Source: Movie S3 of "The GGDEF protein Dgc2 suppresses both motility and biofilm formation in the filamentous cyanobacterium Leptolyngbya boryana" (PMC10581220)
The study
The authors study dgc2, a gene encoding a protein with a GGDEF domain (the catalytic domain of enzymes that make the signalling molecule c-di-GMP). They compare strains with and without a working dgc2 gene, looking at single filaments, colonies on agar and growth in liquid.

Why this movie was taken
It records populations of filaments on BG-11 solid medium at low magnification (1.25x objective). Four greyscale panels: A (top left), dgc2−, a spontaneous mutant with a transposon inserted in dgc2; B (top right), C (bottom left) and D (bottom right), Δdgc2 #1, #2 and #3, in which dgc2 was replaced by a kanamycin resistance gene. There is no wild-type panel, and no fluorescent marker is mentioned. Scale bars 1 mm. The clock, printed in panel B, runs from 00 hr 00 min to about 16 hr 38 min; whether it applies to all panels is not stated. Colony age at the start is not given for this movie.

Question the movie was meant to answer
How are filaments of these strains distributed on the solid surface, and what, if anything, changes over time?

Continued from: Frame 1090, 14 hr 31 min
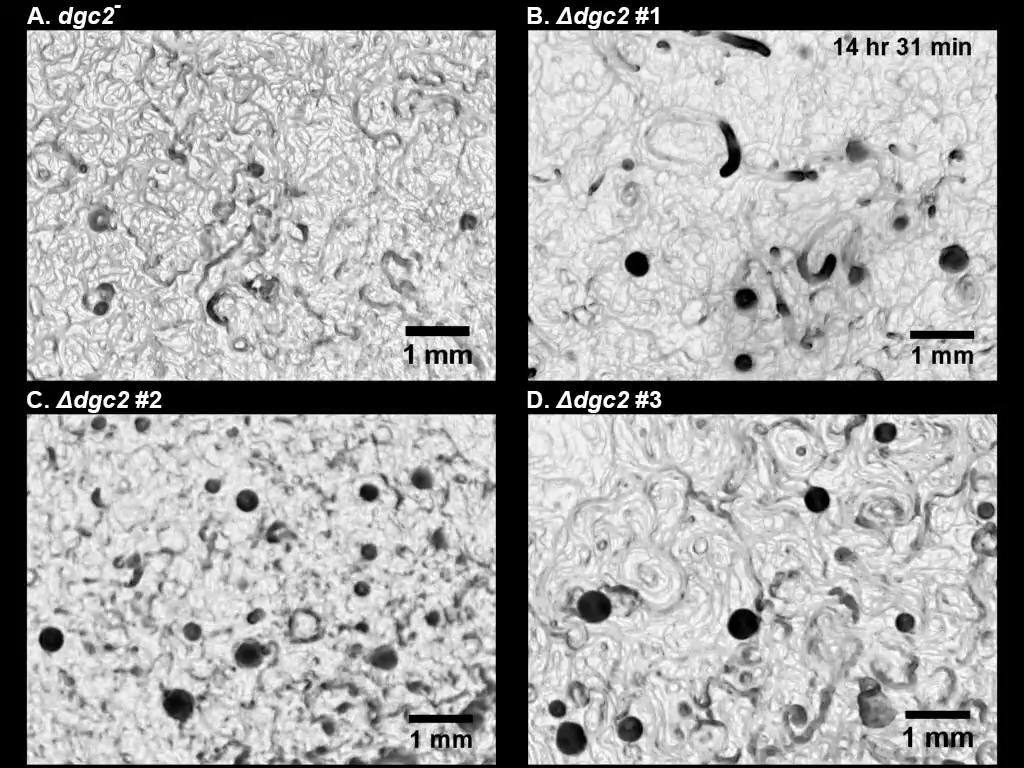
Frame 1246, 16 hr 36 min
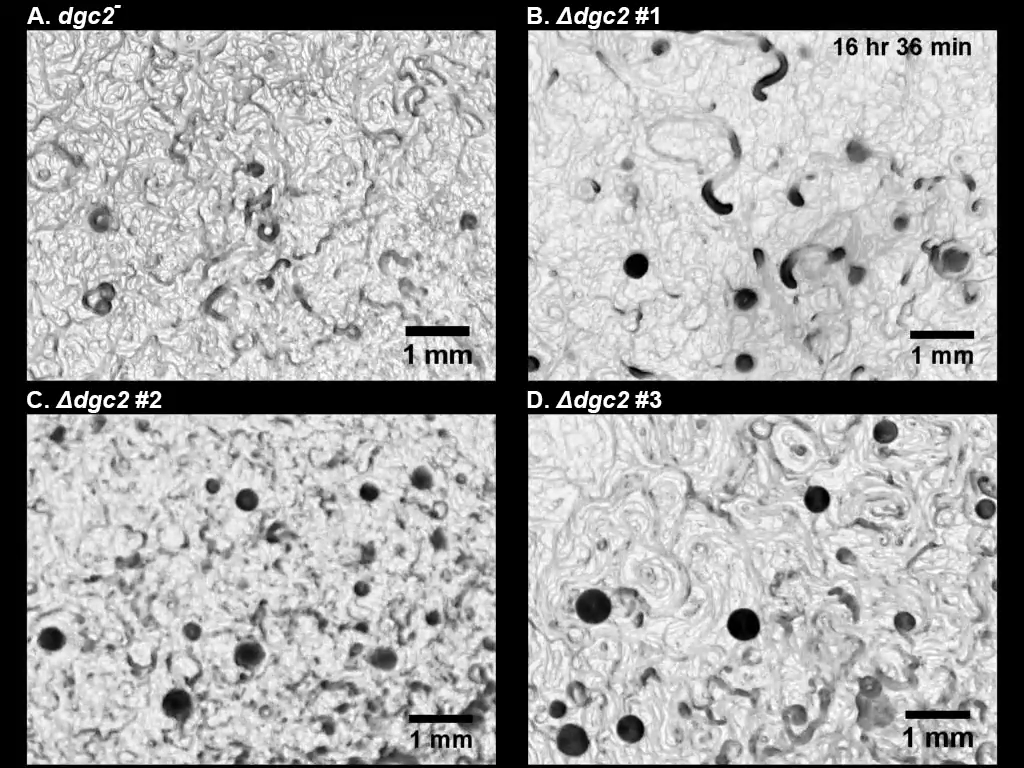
The right-hand Δdgc2 #1 disc is coming apart, after its filaments reversed their circling. It pales steadily and spreads from about 0.45 to 0.55 mm, its outline turns ragged and a curved bundle lies along its edge, so hours of stability and captured filaments did not lock it closed. Perhaps reversal leaves filaments of opposite heading mixed together, and they push one another outward.

Steering in bundles there is changing sign. The thick comet that had been bending clockwise straightens, then swings counterclockwise into an S, its front still advancing at about 0.1 µm/s. The bundle at the top edge likewise curves clockwise before its tip bends back. Leading filaments probably set each new bend and followers inherit it. The J's front continues counterclockwise over the top and down the far side but leaves an open arch, so self-following has not closed it. The two small comets join within about 20 minutes, then travel as a single comet.

In dgc2−, a dense ring forms as the older curl thins. In Δdgc2 #3, the clump peels away from the left disc, which stays large at about 0.52 mm, and the lobed mass spreads further. The large Δdgc2 #2 discs hold while the neighbouring ring disperses.

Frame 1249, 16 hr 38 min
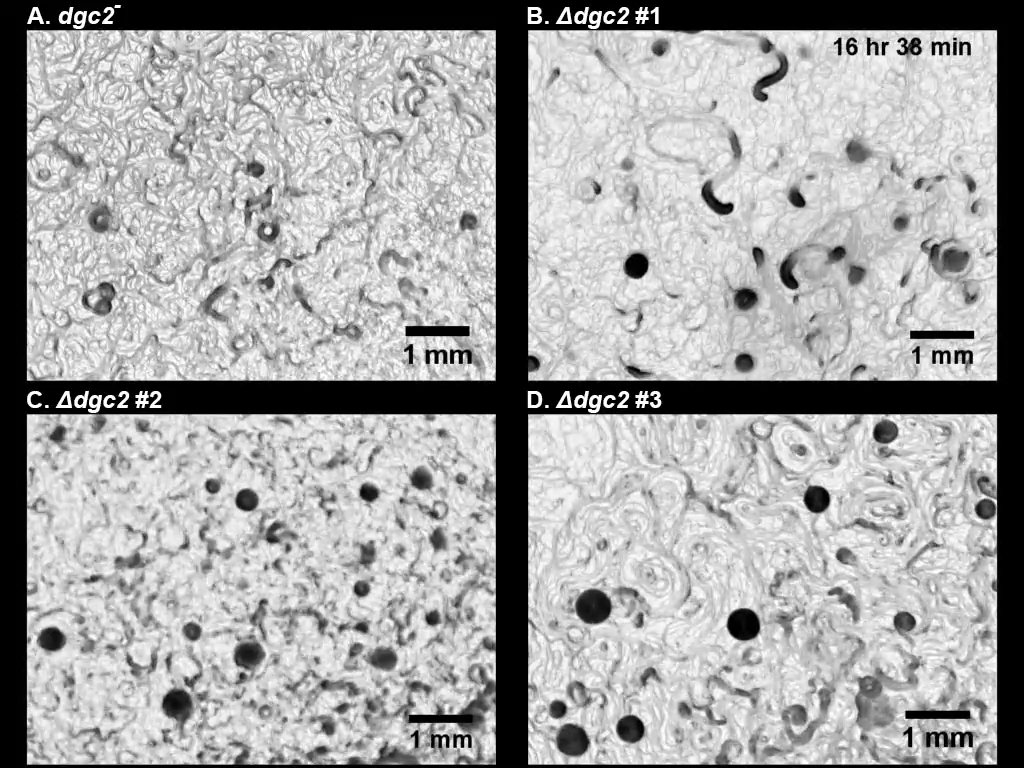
The populations have not visibly changed over these last two minutes, which is what their gliding speed predicts: at 0.1–0.2 µm/s, a bundle's front would advance only about 10–25 µm, too little to make out at this magnification. The pause therefore does not mean that filaments have stopped.

Several outcomes stay open as the recording ends. In Δdgc2 #1, the J remains an open arch and the loosening right-hand disc has not finished dispersing. Dense discs, rings, comets and meshwork still coexist, so these populations have not settled into one final arrangement. Probably, aligned filaments keep being captured and released, with the longest-lived discs holding filaments that circle steadily and rarely turn outward. Intact dgc2 is not needed for this reorganisation. This movie has no wild type, but in the paper's single-filament movie wild-type and complemented filaments hardly move in 20 minutes while mutant filaments glide, so losing dgc2 probably supplies the motion that all these patterns depend on.

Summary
*L. boryana* filaments move as chains of cells, and here aligned filaments glide together as comet-shaped bundles, circle as rings or coils, and pack into dense discs. All four populations were already patterned at 00:00 and kept rearranging. In Δdgc2 #1, bundles moved at roughly 0.1–0.3 µm/s. Discs widened by capturing bundles (0.27 to 0.33 mm about 04:31; 0.32 to 0.36 mm about 09:09), but one dispersed around 07:07, another opened into a coil by 10:40, and the right-hand disc, enlarged by that coil, came apart after 14:30. Bundles also passed each other, merged, or switched turning direction, as in the S-shaped comet near 16:36. In Δdgc2 #3, a small disc on the spiral's rim took in part of the rim bundle by 02:07 and grew from 0.29 to about 0.5 mm by the end, while the spiral broke up from its core between about 06:00 and 08:00. Large Δdgc2 #2 discs stayed put, and a new one formed by about 07:00. The dgc2− population remained mostly meshwork with rearranging bundles and a few fixed discs. Slime, adhesion and leader-following probably underlie this, but single filaments were not resolved.

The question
The movie answers this partly. The 00:00 frame clearly shows uneven distributions: meshwork, bundles, rings and discs in all four populations, plus the Δdgc2 #3 spiral. Later frames show that travelling bundles, rings and discs interconvert. Comets are most prominent in Δdgc2 #1 (04:31, 07:38, 16:38), while several discs enlarge in Δdgc2 #3 and many hold in Δdgc2 #2. Intact dgc2 is therefore not required for gliding, bundling or disc formation. This movie lacks wild type and complementation, but the paper's single-filament movie has both: wild-type and complemented filaments hardly moved in 20 minutes, whereas dgc2− and Δdgc2 filaments glided. Loss of dgc2 thus releases motility, and collective patterns probably follow from it; whether it also changes how bundles stick or turn is not shown, and c-di-GMP was not measured here. The rates assume the clock applies to every panel.

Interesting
First, discs that stay fixed for hours are circulating traps, not inert plugs. The paper's close-ups of three Δdgc2 #1 discs show filaments circling inside, clockwise in one and counterclockwise in two; in one the inner pace was about 0.2–0.3 µm/s, like that of travelling comets. One disc reversed its circling at about 14:00 and then fell apart. Rotating discs of both handednesses that arise by self-following are also known in Pseudanabaena (PMC8365994). That reversal causes collapse is a guess; sparsely labelled filaments imaged through a reversal would test it.

Second, bundles bend both ways and change sign, while the rear follows the front's path. Leading filaments probably steer, and old slime trails may guide them; the paper's India-ink movie is described as showing stained trails behind Δdgc2 filaments. I am confident about the turns, but less so about the cause. Removing a bundle's front by laser, or laying artificial trails, would test this.

Third, three strains with the same intended deletion behave differently: Δdgc2 #1 is comet-rich, Δdgc2 #2 disc-rich and Δdgc2 #3 whorled at first, with several discs that enlarge. Local density, agar wetness, colony age or second-site mutations could explain this, and cell growth over 16 hours may add to disc size. The contrast is clear in these fields, but one field each may be unrepresentative. Replicates at matched density and age, with genome sequencing, would help.

